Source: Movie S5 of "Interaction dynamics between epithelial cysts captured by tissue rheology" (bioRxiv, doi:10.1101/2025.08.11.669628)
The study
The authors grow MDCK (dog kidney epithelial) cysts, each a fluid-filled lumen enclosed by a single layer of epithelial cells, follow how neighbouring cysts interact, and measure the mechanics of the cell layer by micropipette aspiration and laser cutting, in wild-type and E-cadherin knock-out cells.

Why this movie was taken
It is the example of the laser cutting test. A single wild-type cyst, grown in Matrigel until day 4 after seeding, is cut with a 355 nm UV laser along a line about three times the height of the monolayer. Changes in the cyst over time are used to estimate the tension of its wall. One panel, greyscale transmitted-light view; no fluorescent marker is shown. The printed clock is mm:ss, from 00:00 to 05:00 over 31 frames, so about 10 s per frame. Scale bar 20 µm. The position of the cut is not marked, and its exact time relative to 00:00 is not stated.

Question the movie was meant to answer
Do the lumen, the cell layer and the outline of the cyst change after a laser cut, and if so how, where and how fast?

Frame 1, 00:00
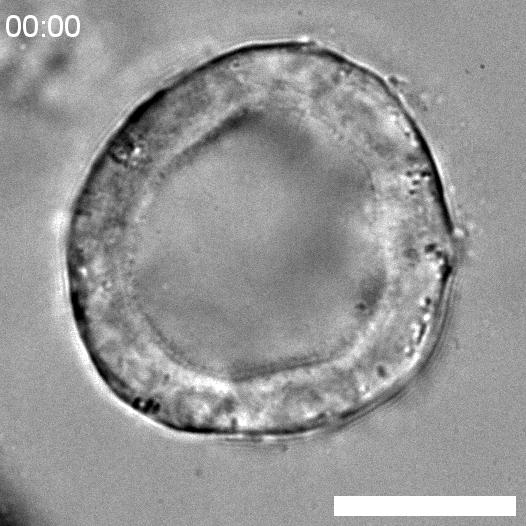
This MDCK cyst is a closed, pressurised shell: one layer of polarised kidney epithelial cells surrounds a fluid-filled lumen, with apical faces inward and basal faces against the Matrigel. In MDCK cysts generally, apical chloride secretion draws in water while tight junctions limit leakage, so the lumen builds up hydrostatic pressure. The wall balances that pressure with tension, from actomyosin contractility and elastic stretch carried between cells by E-cadherin junctions. A laser cut about three wall heights long tests this balance: if the wall is breached, pressure should drive fluid out and the tense layer should recoil, shrinking the lumen and thickening the wall at a rate set by tension, pressure and resistance to outflow.

At 00:00 the cyst looks inflated and continuous. It is about 42 µm across, with a rounded lumen near 28 µm wide and a wall roughly 6–8 µm thick all round, so a matching cut would be about 20 µm long. The apical boundary is smooth with a few blunt corners, and the basal outline is mostly taut and convex, as expected of a wall under tension. One flank has a small basal notch with granules beside it, but no open gap crosses the wall there. The notch could be a cell boundary, attached debris or early laser damage; this frame cannot tell.

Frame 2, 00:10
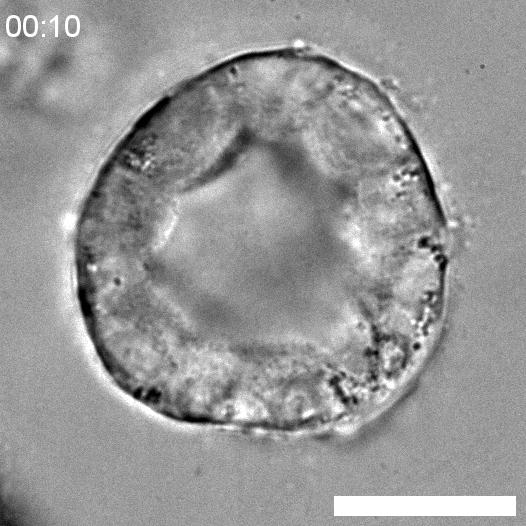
Within 10 s the cyst partly deflates: the wall has almost certainly been breached, letting pressurised lumen fluid escape while the stretched cell layer recoils. Laser drainage of other MDCK cysts gave an estimated lumen pressure of about 65 Pa [PMC12238380]. The lumen narrows from about 28 to 22–24 µm, which for a roughly spherical lumen means losing around half its volume, while the whole cyst shrinks only to about 41 µm. The cells take up the difference by becoming taller, with the wall now about 8–10 µm thick. Such speed favours passive release of stored elastic and contractile tension over new myosin recruitment or ion-driven fluid absorption.

The apical side moves most. Cells now bulge into the lumen, making its edge angular, as expected when pressure no longer flattens their apices; most of the basal outline stays smooth. Along about 10 µm of one flank, dark granules and disrupted texture newly cross the wall, the crisp basal edge is lost and a small pale bump pushes outward. This is probably the laser damage, although no open gap is resolved. The notch noted earlier, higher on that flank, is therefore a less likely cut site.

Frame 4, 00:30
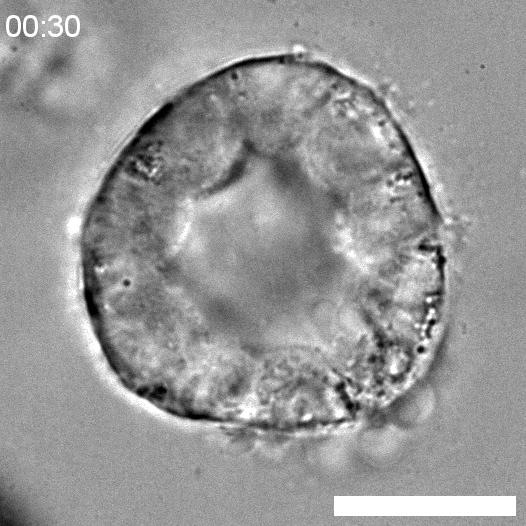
The breached cyst keeps draining, but more slowly: pressure and wall tension, which drive fluid out, probably fall as the lumen empties. The lumen shrinks from about 22–24 to 19–21 µm over 20 s, roughly another quarter of its volume, while the cyst narrows to about 40 µm. Away from the damage the wall retracts toward the lumen. Its apical side moves 1.5–2 µm and its basal side less than 1 µm, so these cells continue to thicken.

The damaged flank does the opposite: its granular landmarks move about 0.7 µm outward. The intact wall may be shifting the whole cyst toward the wound, or the weakened stretch may be yielding. Rounded, pale blebs appear outside it by 00:20 and enlarge by 00:30, and a faint one shows on the lumenal side. Blebs on both faces are probably membrane of injured cells whose cortex has lost its grip, although escaping cytoplasm or lumen fluid could contribute. A granular cell beside the break domes into the lumen, consistent with lost lateral tension or swelling after injury. No open channel or sealing is visible.

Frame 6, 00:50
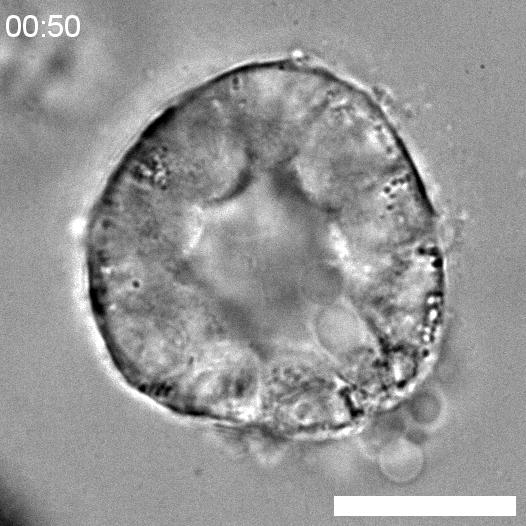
The cut cyst is still deflating, but its recoil is losing speed, as expected when pressure and stored wall tension run down together. The lumen narrows from about 19–21 to 16–18 µm across, but stays about 21 µm long from the cleft between two bulging cells to the opposite wall. On the flank facing away from the damage, the apical surface advances 0.7–0.8 µm by 00:40 and about 0.5 µm in the next 10 s. Its basal side moves only about 0.6 µm in total, and a granule midway through the wall moves about 1 µm, so these cells are elongating radially. Their apices bulge more and the cleft deepens, probably because low pressure lets each apical cortex round up.

The damaged flank moves another 0.7 µm outward, so the recoil draws the intact wall toward the wound rather than toward a fixed centre. The lumenal bleb swells to about 5 µm, with a fainter one beside it, while the outer blebs become rounder and sharper. The inner blebs occupy lumen space, so its narrowing slightly overstates drainage. No open channel or sealing is visible.

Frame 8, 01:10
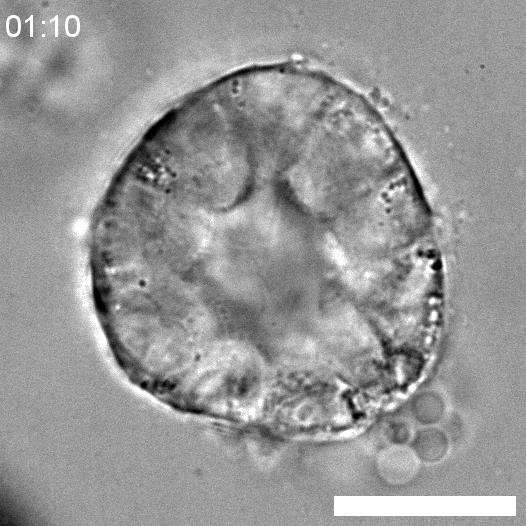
The cyst is still deflating, with the wall shortening laterally and its cells growing taller. The apical surface of the flank opposite the damage advances about 0.5 µm in each 10 s step, close to its last pace, so the slowing seen earlier has not clearly continued. Its mid-wall granule moves about 0.7 µm and its basal edge about 0.4 µm over the interval. The damaged flank moves a similar 0.4 µm, but outward, in the same direction as the retracting wall opposite. The lumen narrows to about 14–15 µm as the two bulging cells advance and crowd their cleft. Outflow resistance, viscous remodelling of the cells or residual actomyosin contraction could set this pace.

Outside the wound, the blebs resolve into four or more separate spheres, suggesting injured cells are still releasing membrane-bound cytoplasm; whether any have detached is unclear. The large lumenal bleb loses its sharp rim by 01:00 and is indistinct by 01:10, so it has burst, retracted or left the focal plane. A smaller rounded rim remains beside it. No sealing or lumen refilling is visible.

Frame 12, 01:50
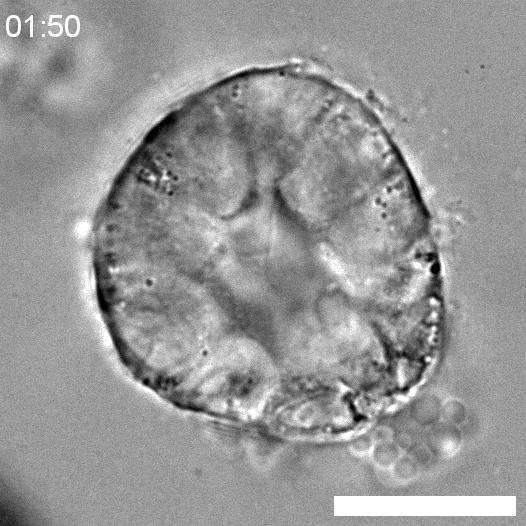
The breached cyst is still contracting, now at about half its earlier pace, so it has passed from fast deflation into slower creep. Opposite the damage, the mid-wall granule moves about 0.8 µm inward in 40 s, versus 0.7 µm in the previous 20 s, and the basal edge about 0.4 µm. The intact basal outline likewise shortens by about 2%, as much as in the previous 20 s. The lumen narrows to roughly 12–13 µm, and the bulging cells squeeze their cleft tighter. Fine lines appearing across the lumen from 01:30 are probably apical cell borders on its roof or floor, reaching the focal plane as it collapses in depth too.

Injured cells probably keep shedding cytoplasm: the large pale outer sphere gives way to a cluster of smaller ones, and the small lumenal rim, present since 01:00, becomes a clearer rounded bulge. The granular cell by the break now looks flatter as the neighbour on its intact side bulges over it, favouring volume loss over lasting swelling. The damaged flank shifts outward by only about 0.3 µm. No sealing or refilling is visible.

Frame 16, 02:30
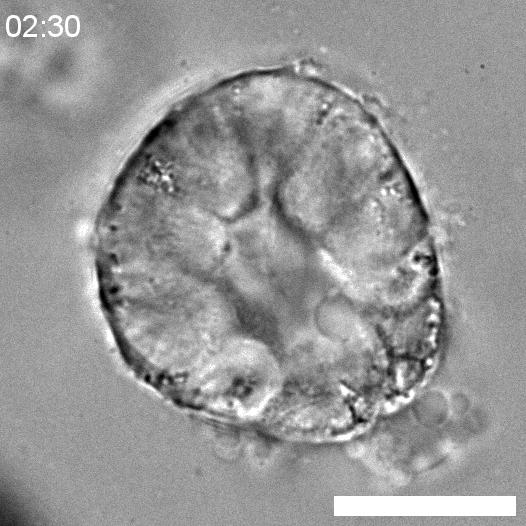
The cyst keeps creeping inward, mainly at its apical side, with no sign yet of a new balance. On the flank facing away from the damage, a dark apical granule advances 0.6–0.7 µm in 40 s and the rounded cell near the wound about 0.5 µm, against 0.2–0.3 µm for the basal edge. The basal edge beside the rounded cell also still retracts about 0.3 µm. The lumen narrows to roughly 11 µm. With little pressure probably left to drain, cortical tension rounding each apex, resisted by cell viscosity and crowding neighbours, could set this residual pace.

Beside the wound, the lumenal bulge persists as a smooth sphere 4–5 µm wide, so it is a stable bleb rather than a brief one. Outside, the farther spheres lose their separate outlines from 02:10 and a thin, continuous edge begins to bound the region they occupied, while one sphere about 4 µm wide stays distinct. The spheres may be fusing into a larger sac, or lying inside a lifted sheet such as basement membrane. Lumen lines and mid-wall granules also fade, so a shift in depth may contribute. No sealing or refilling is visible.

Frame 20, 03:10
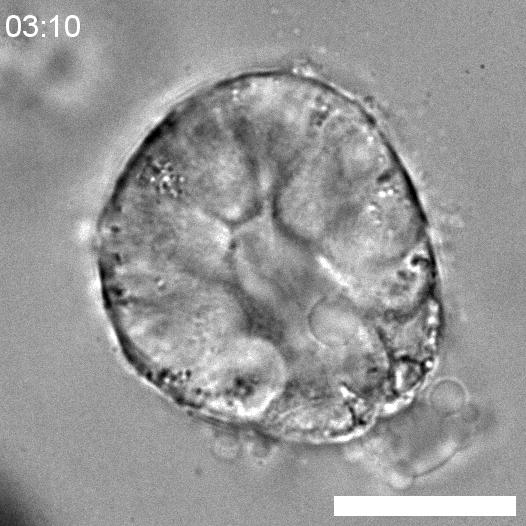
The cyst is still creeping toward a smaller lumen rather than settling. Opposite the damage, the apical granule moves about 0.7 µm inward in 40 s and the basal edge about 0.3 µm, so the cells are still lengthening mainly at their apical ends. The two bulging cells pinch their cleft further, and the lumen narrows by roughly 1 µm, to about 10 µm across. This pace is no slower than over the previous 40 s. Residual cortical contraction, slow viscous flow within cells or continued leakage could sustain it.

Beside the wound, the lumenal bleb swells gradually to about 5–6 µm, as expected if cytoplasm is still filling membrane poorly held by its cortex; it also takes up lumen space. Outside, the thin edge lengthens into an arc, so a single sac now replaces most of the cluster of spheres, favouring fusion or confinement under one membrane over loss of focus alone. The distinct 4 µm bleb shifts 1.5–2 µm along the wall and gains a sharper rim; whether it has detached is unclear. No sealing or refilling is visible.

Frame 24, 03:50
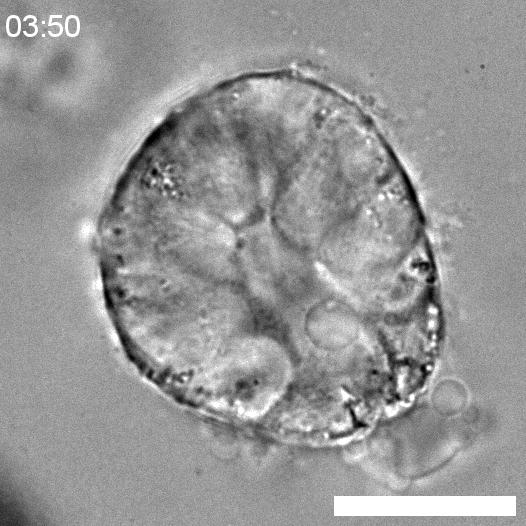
The cyst keeps creeping inward at its apical side, while the basal outline moves very little. Opposite the damage, the apical granule advances about 0.6 µm in 40 s, close to its previous pace, but the basal edge moves only 0.1–0.2 µm. The rounded cell and the apices on its far side also advance about 0.5 µm, narrowing the lumen to about 9 µm across. With pressure probably low, apical cortical tension may now be rounding the cells individually: the two bulging cells pinch their cleft to about 1 µm, and a curved border emerges between two neighbours farther round the intact wall, although focus may contribute to that border. Residual leakage remains possible.

Beside the wound, the lumenal bleb grows little, to nearly 6 µm, but its outline becomes almost a closed ring. Its base may be narrowing, or it may overlap the wall at another depth; detachment is not shown. Outside, the arc bounding the sac lengthens further, so the sac persists beyond the damaged flank. The neighbouring 4 µm bleb holds its size and nearly its position, suggesting its inflation has stalled. No sealing or refilling is visible.

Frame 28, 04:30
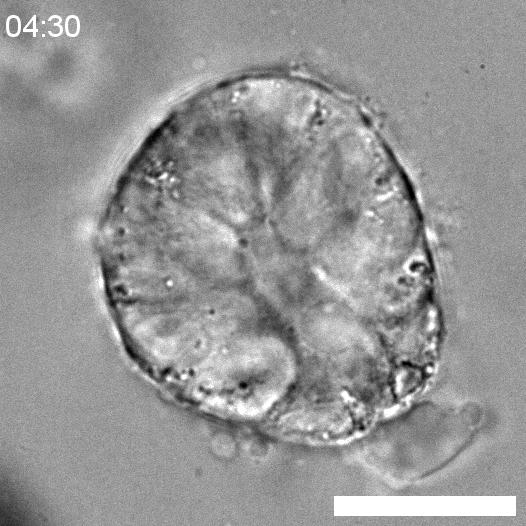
The cut cyst is still contracting, but its apical creep now looks slower, consistent with the residual tension and pressure difference running down or with crowded neighbours resisting further bulging. Opposite the damage, the apical granule advances about 0.4 µm in 40 s, against 0.6–0.7 µm over the previous interval, and the basal edge moves at most 0.2 µm. The rounded cell also advances about 0.4 µm, and the lumen narrows to 8–9 µm across. The two bulging cells now nearly touch across their cleft. One slow interval cannot establish a new balance.

Beside the wound, the lumenal bleb loses its rim, but its pale body and a bright granule at its margin stay in place, so it has probably not burst. The outer 4 µm bleb fades from 04:10 and is barely visible by 04:30. Granules sharpen in intact cells and the sac's edge becomes clearer over the same steps, so a depth shift is the likelier cause than rupture or retraction. That shift also makes the apparent closing of the cleft less certain. No sealing or refilling is visible.

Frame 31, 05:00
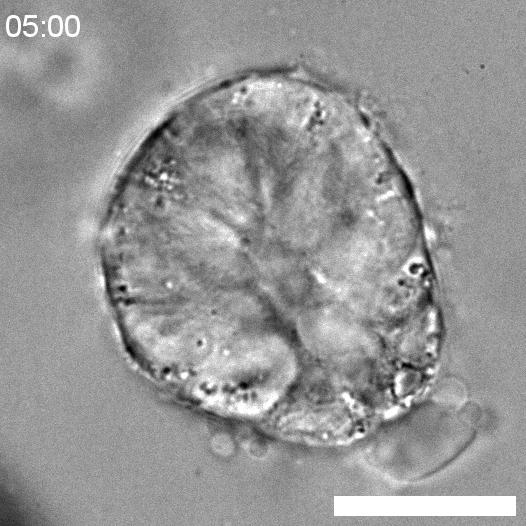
The cut cyst is still creeping, very slowly: a new mechanical balance is closer but not shown. Opposite the damage, the apical granule moves about 0.25 µm in 30 s, the same rate of roughly 0.1 µm per 10 s as over the previous 40 s. The rounded cell advances about 0.2 µm, and the intact basal outline still shortens slightly. Low residual pressure and crowding by neighbours probably now nearly balance apical cortical tension.

The lumenal bleb survives as a pale, rounded body whose convex face now lies close to the rounded cell, leaving the lumen there only a narrow slit. Outside, a sphere 3–4 µm wide reappears by 04:40 where the earlier bleb faded, so that bleb probably only left focus. The sac beside it has a continuous thin edge and measures about 12–13 by 8 µm.

Over five minutes the lumen has narrowed from about 28 to 8 µm across, with more than half of that loss in the first 50 s, but it remains about 16 µm long. The intact wall has moved inward while the damaged flank has shifted nearly 3 µm outward since 00:10. No sealing or refilling is visible.

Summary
This MDCK cyst works as a pressurised shell: lumen pressure stretches one layer of epithelial cells, whose elastic and actomyosin tension probably balances it. At 00:00 the lumen is about 28 µm wide inside a thin, taut wall. By 00:10 it has narrowed to 22–24 µm and by 00:50 to 16–18 µm, so the wall has very probably been breached, draining fluid while the cell layer recoils. The cells become taller as the inner surface shrinks, and their apices round up with deepening clefts between them.

Between 01:10 and 01:50 fast deflation gives way to slow creep, probably limited by cell viscosity, crowding and weakening pressure. By 05:00 the cells converge almost like a rosette around a lumen about 8 µm across and 16 µm long, partly a slit, and still creep at roughly 0.1 µm per 10 s. Granular cells and blebs on both faces mark probable laser damage on one flank, which shifts outward while the intact wall moves in. From 02:10 the outer spheres give way to one large sac. No sealing or refilling is visible.

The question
The lumen, cell layer and outline all change. The lumen narrows by about 70% across but much less along its length, with more than half of the narrowing by 00:50; the wall thickens around its intact circumference. The cyst narrows from about 42 to 37 µm, but its height falls only by about 2 µm. Its outline retracts 3–4 µm on the flanks away from the damage, and the intact basal contour shortens by about 13% after 00:10. The damaged flank instead moves nearly 3 µm outward after 00:10, most of it by 01:10 (compare 00:10, 00:50 and 05:00).

The movie answers clearly that the cyst deflates, and partly where and how fast. No open channel is resolved, cut time is unknown, 10 s sampling may miss the first recoil, and focus drifts late. Tension cannot be separated from pressure and outflow resistance by eye. No uncut control is shown here; an uncut cyst held by a pipette in a companion movie keeps its outline for the first minute, though its lumen is not resolved.

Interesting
1. A thin-edged sac, about 12–13 by 8 µm, forms beyond the damaged flank between 02:10 and 05:00, where separate blebs had been. It could be blebs fused into one, or basement membrane lifted around them by escaping fluid. Its presence is fairly certain, its identity is not. Membrane dye, labelled laminin and a lumenal tracer would distinguish these.

2. The intact wall moves toward the wound while the damaged flank moves outward, and landmarks within the damage separate only from about 6.7 to 7.1 µm, so the wound hardly gapes in this plane. The whole cyst may shift as it shrinks, or the injured stretch may yield to the contracting remainder. The asymmetry is clear, the cause a guess. Beads in the gel and integrin blocking, with cuts on different flanks, could test it.

3. Neighbouring apices round up as the lumen collapses, most strikingly in one domed cell near the wound. Cortical tension may reshape cells once pressure stops flattening them, though simple crowding could do the same. I am moderately confident in the shape change. Blebbistatin treatment, apical myosin imaging and reinflation through a micropipette would test the mechanism and its reversibility.

